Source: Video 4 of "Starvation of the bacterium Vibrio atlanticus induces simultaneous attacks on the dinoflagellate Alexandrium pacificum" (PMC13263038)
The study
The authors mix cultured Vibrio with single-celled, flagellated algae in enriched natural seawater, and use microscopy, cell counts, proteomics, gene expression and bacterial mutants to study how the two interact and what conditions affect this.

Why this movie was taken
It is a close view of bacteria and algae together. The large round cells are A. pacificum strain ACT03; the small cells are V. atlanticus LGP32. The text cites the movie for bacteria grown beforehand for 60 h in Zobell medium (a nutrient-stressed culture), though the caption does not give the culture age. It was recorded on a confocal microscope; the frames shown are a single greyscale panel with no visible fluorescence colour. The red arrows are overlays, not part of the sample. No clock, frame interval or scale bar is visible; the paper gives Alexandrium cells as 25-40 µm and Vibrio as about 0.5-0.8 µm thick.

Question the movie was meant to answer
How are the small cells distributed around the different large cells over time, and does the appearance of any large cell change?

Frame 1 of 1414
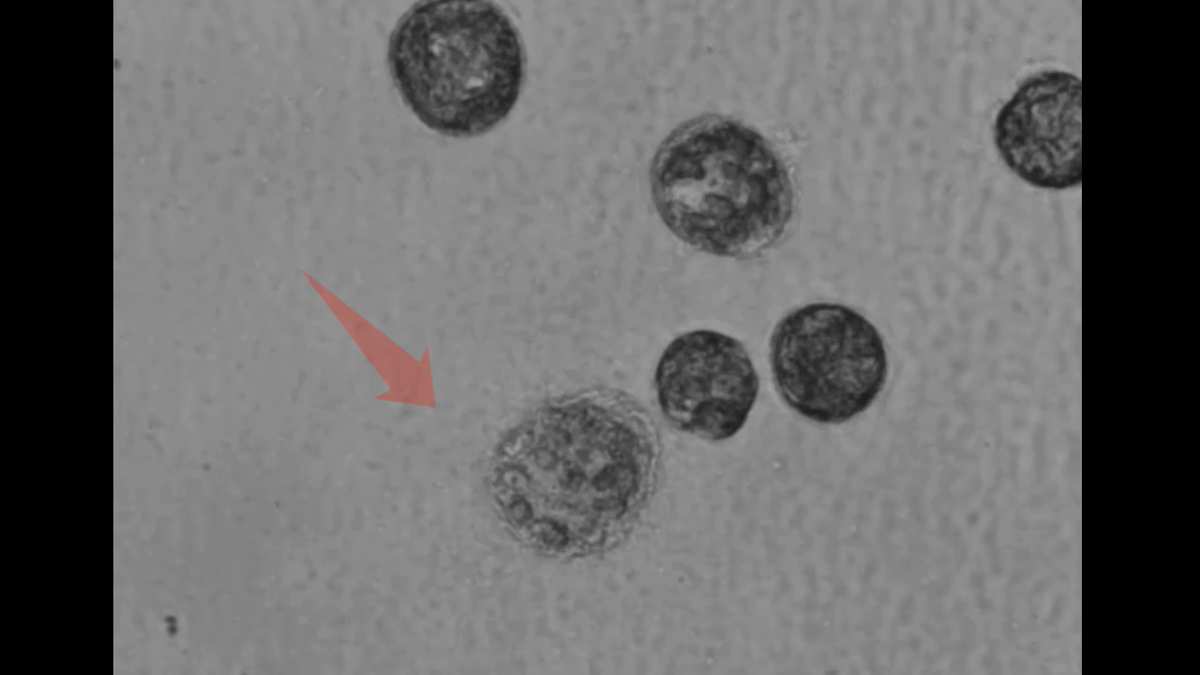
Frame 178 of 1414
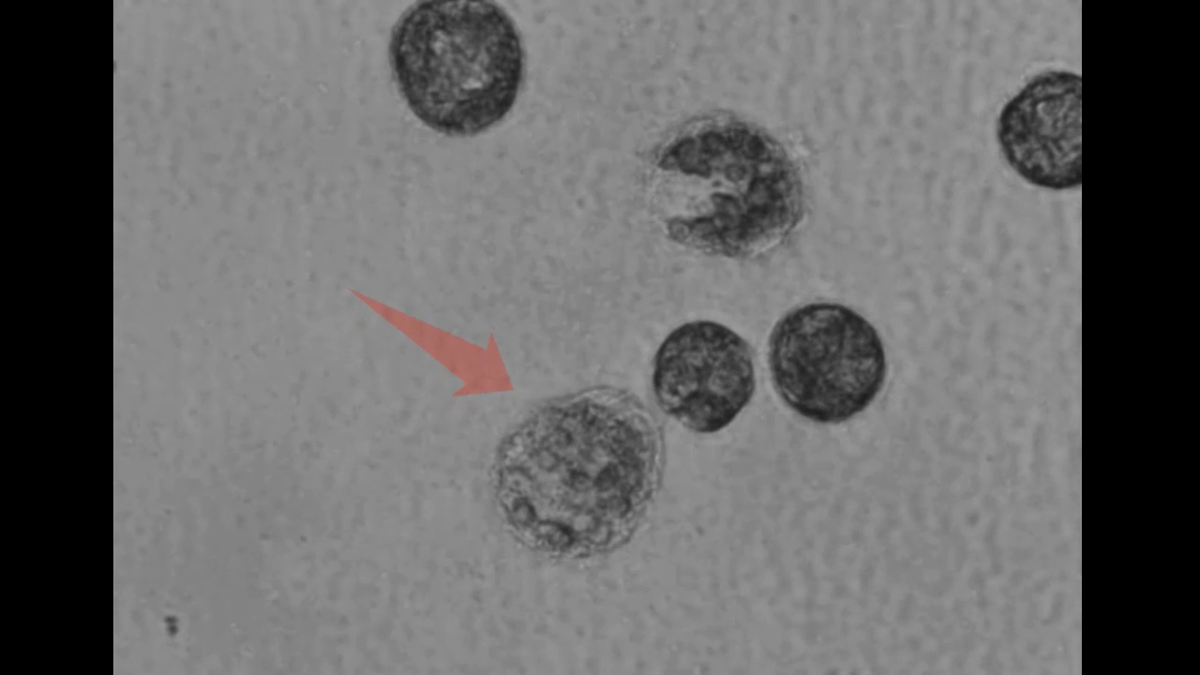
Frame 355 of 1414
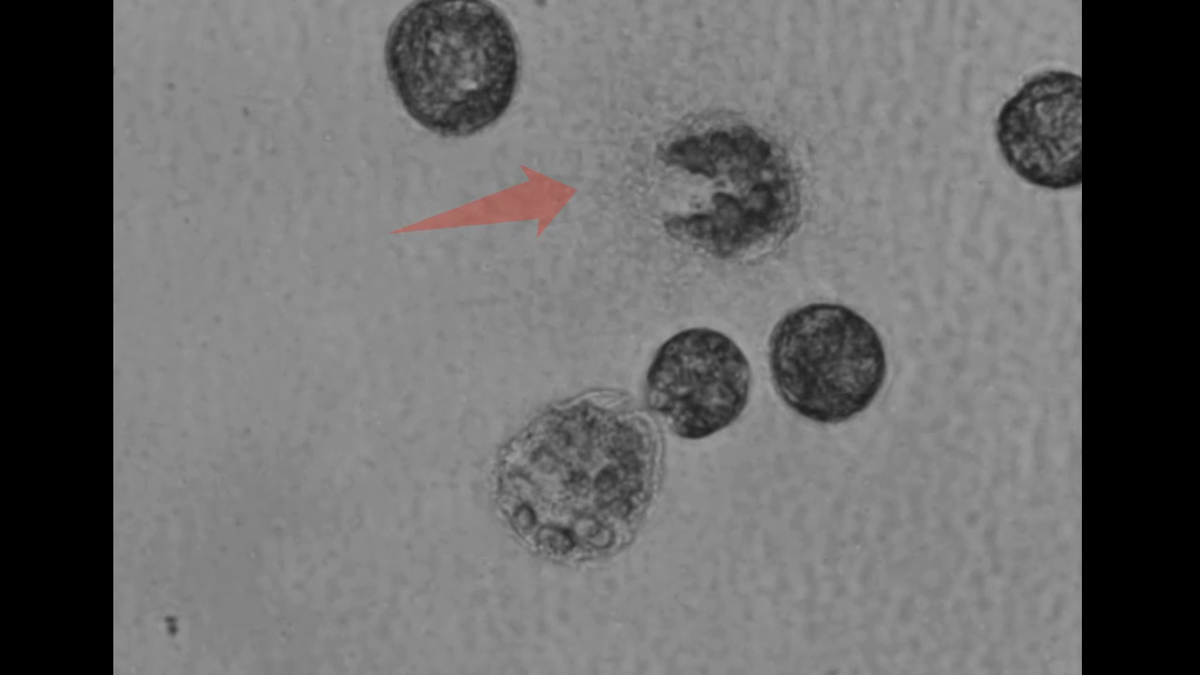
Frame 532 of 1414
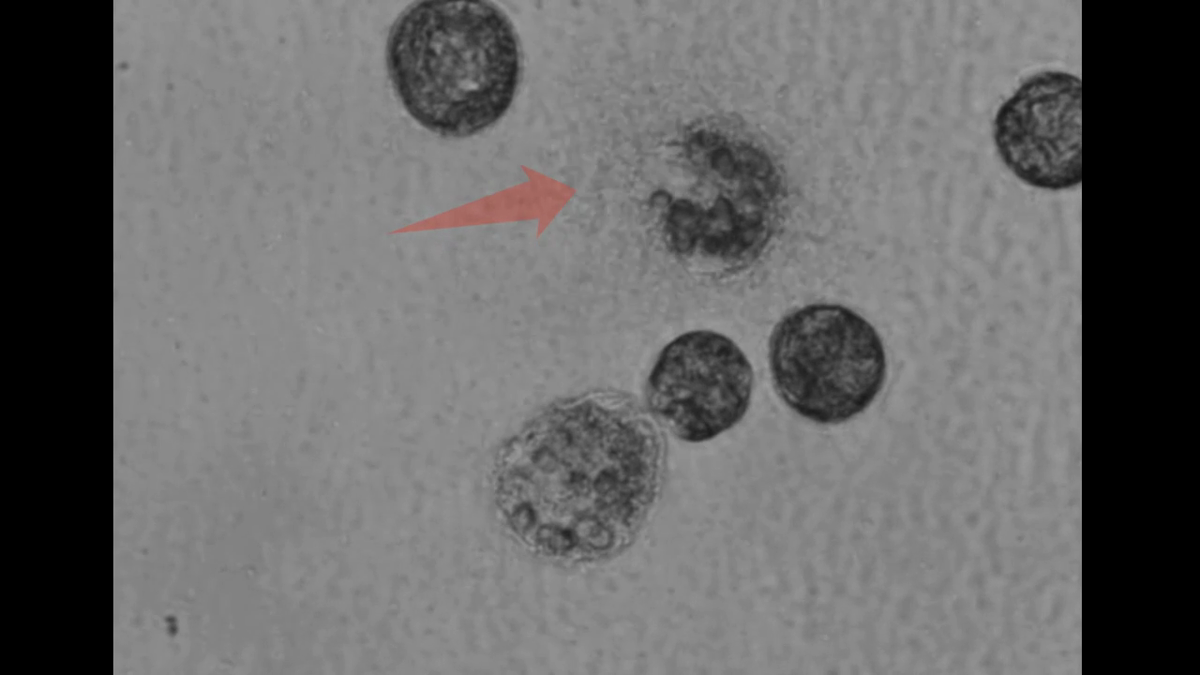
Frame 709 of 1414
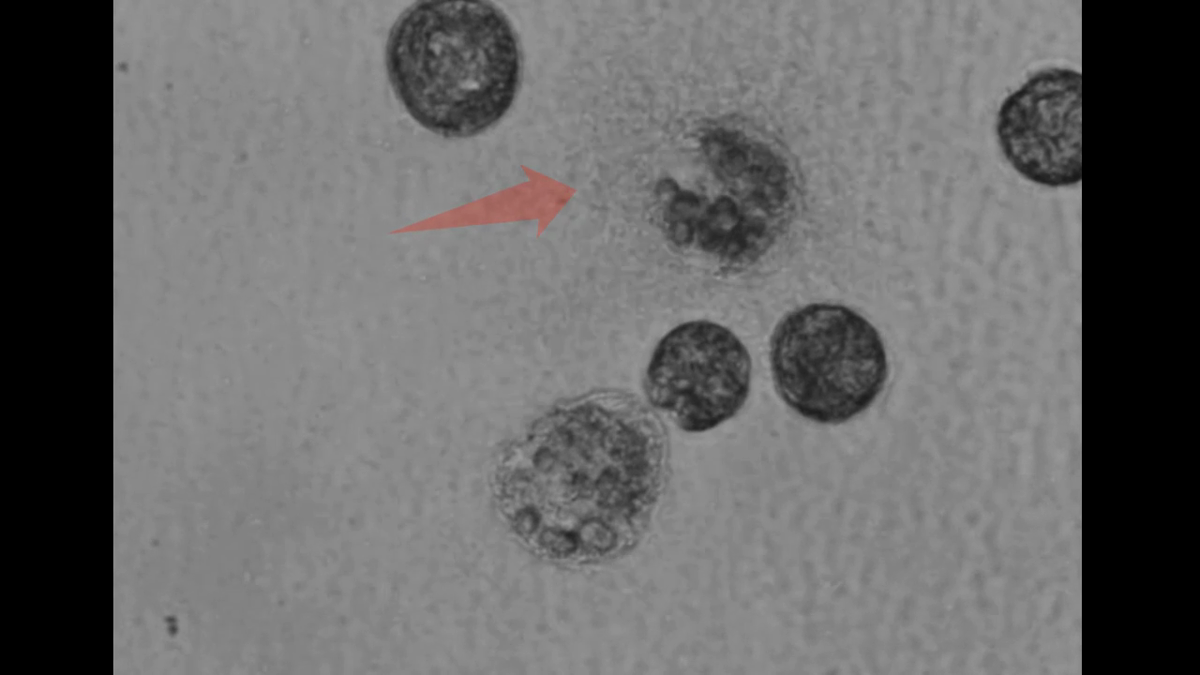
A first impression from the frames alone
Crowding follows the opening of the alga, while the older remnant's fringe thins and later partly recovers. Seen: the alga's dark rim fades on one side mostly before frame 60 and is gone by about frame 90. Moving specks outside the gap increase only from about frame 100, and a halo is plain by frames 283-355. Over the same span the remnant's moving fringe weakens, then partly returns by about frames 886-985. Inference: the visible crowd looks like a response to leakage, with bacteria possibly leaving a depleted source for a fresher one. The alga already had a gap at frame 1, so earlier attack by a few cells or by secreted factors is not excluded. Transfer between the two algae is a guess, because no individual bacterium is tracked.

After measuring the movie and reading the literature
Bacteria crowd an alga after its side weakens
In the one alga seen breaking open in this movie, a dense cloud of swimming bacteria became measurable only after one side had begun to fail, while the cloud around an older dead alga thinned and later returned; whether leaking contents caused this was not tested.

One alga in this movie loses the dark edge on its left side, and a cloud of moving specks, presumably Vibrio, then grows around it. What was not tested comes first: no movie here combines a leak dye with tracked bacteria, so the cause of the crowding is inferred from one event.

In that alga (1 of 1) the edge weakens from frames 25-31 and falls again at 103-115, while two other edge sectors hold. Movement outside it stays flat until about frame 95, clears its noise from 108, reaches half its height near 260 and ends more than twentyfold higher. Weakening thus precedes the measurable crowd, although the last step of edge loss coincides with its onset. The earliest rise is not clearly on the gap side; the right half-ring crosses its threshold slightly before the left. From about frame 147 the failed side leads strongly, and the far side catches up some 200 frames later. Leakage that draws bacteria fits this best, but a gap was present at frame 1, and a few early cells or secreted compounds could have begun the damage.

The older remnant (1 of 1) behaves oppositely at first. Its fringe falls from 4.1 to 1.1 as the new cloud grows, then returns to 4.4 by frames 880-1000. An intact neighbour inside the widening halo rises equally late, so the return is not shown to be specific. In signal units the remnant's loss is under a fifth of the new alga's gain, so transfer can be only part of the supply.

Video 2, with green Vibrio, shows the exchange directly: the crowd leaves the upper alga for the central one across a visible bridge and goes back, while a third alga stays bare. Video 1 shows five swarms largely in succession. Neither shows the cell edge. In Video 2 bacteria gather before the alga's red signal brightens, which leans against a leak-first reading, though brightness is not a leak test.

The source paper reports the move from first to second alga and explains it as communication. It places crowding before killing and says lysed algae are not attacked, yet likens the crowd to clusters around lysed ciliates. The nearest other paper opened found attachment before leakage in a diatom, with leakage proposed to recruit more bacteria (PMC10653928). Gathering at leaking cells is therefore a known kind of behaviour; what remains is a timing in one alga that questions the paper's sequence, and an apparent return to an earlier victim.

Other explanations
1. Authors' model: coordinated attack, then concentrated lytic compound kills (Fig. 5). For: Video 2 order; washed Vibrio and a pvuB mutant do not attack. Against: the rim of this alga weakens before a measurable crowd. 25% as the cause of this alga's opening. A mixed account (secreted factor weakens, leak attracts, crowd finishes) fits everything seen.
2. A few early attackers below detection. Baseline 0.77 against 0.2 far away; movement in the gap rises briefly at frames 40-61 (6.2), but other interior regions rise too as the alga shifts. 40% for some contribution; overlaps with the others.
3. Halo is algal debris. Against: it grows over hundreds of frames, the remnant's fringe recovers, GFP movies show such halos of Vibrio, and the supernatant-only burst alga of Video 5 has no such halo by eye (unmeasured). 10%.
4. Focus or compression artefact. Distant background stays at 0.19-0.46 and the early changes have opposite sign at two algae. Image brightness jumps in the last frames and the appearance of cells drifts late. 3% for the main rise; about 20% for part of the recovery.
5. No transfer: independent arrivals and departures, or late spread of one widening halo over both remnant and intact neighbour. The remnant's loss is under a fifth of the gain and nobody was tracked. About 50% in this movie; lower in Video 2.

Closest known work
PMC13263038 (source, opened): same movie and reported first-to-second move; it places attack before lysis and, in the passages read, does not report the order or the return.
PMC10653928 (opened in passages), nearest other paper opened: Alteromonas swims to a diatom, attaches, the cell then becomes leaky, and leakage is proposed to recruit more bacteria. Same feedback; opposite measured first step, different alga and bacterium, tens of minutes.
Blackburn et al. 1998 (not opened; known only through the source's citation): clustering around lysed ciliates.
PMC13710752 (abstract only): Alteromonas breaches a diatom shell, exposing protoplasts.
PMC13763866 and PMC12202767 (abstracts only): foraging among patches; chemotaxis to algal exudates.
Left as new: the timing of rim weakening against crowd growth in one dinoflagellate, and return of a fringe to an earlier victim. A remembered study of bacteria at lysing diatoms was searched for and not found, so it remains an untested lead.

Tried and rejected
Near-duplicate frames would fake quiet periods and were removed. A first script ran out of memory. Automatic segmentation merged the remnant with its neighbour, so fixed circles with interpolated centres were used. A claim that the crowd starts first at the gap was dropped: the half-ring thresholds are crossed in the other order (123 left, 108 right), so only the later west-side lead is kept. Gap-interior movement as a test of early entry was rejected because the alga shifts. Corridor activity rises 2.2 to 5.9 (frames 80-248) but cannot separate transit from the spreading halo. Video 1 red intensity before swarming was confounded by swimming algae; only the order of five swarms is kept, above half maximum at frames 13-72, 79-102, 121-163, 313-433, 439-538, with overlapping rises. No lag was claimed from cross-correlation: one event, smoothed trends. The ring of the second alga of the close pair was not measured.

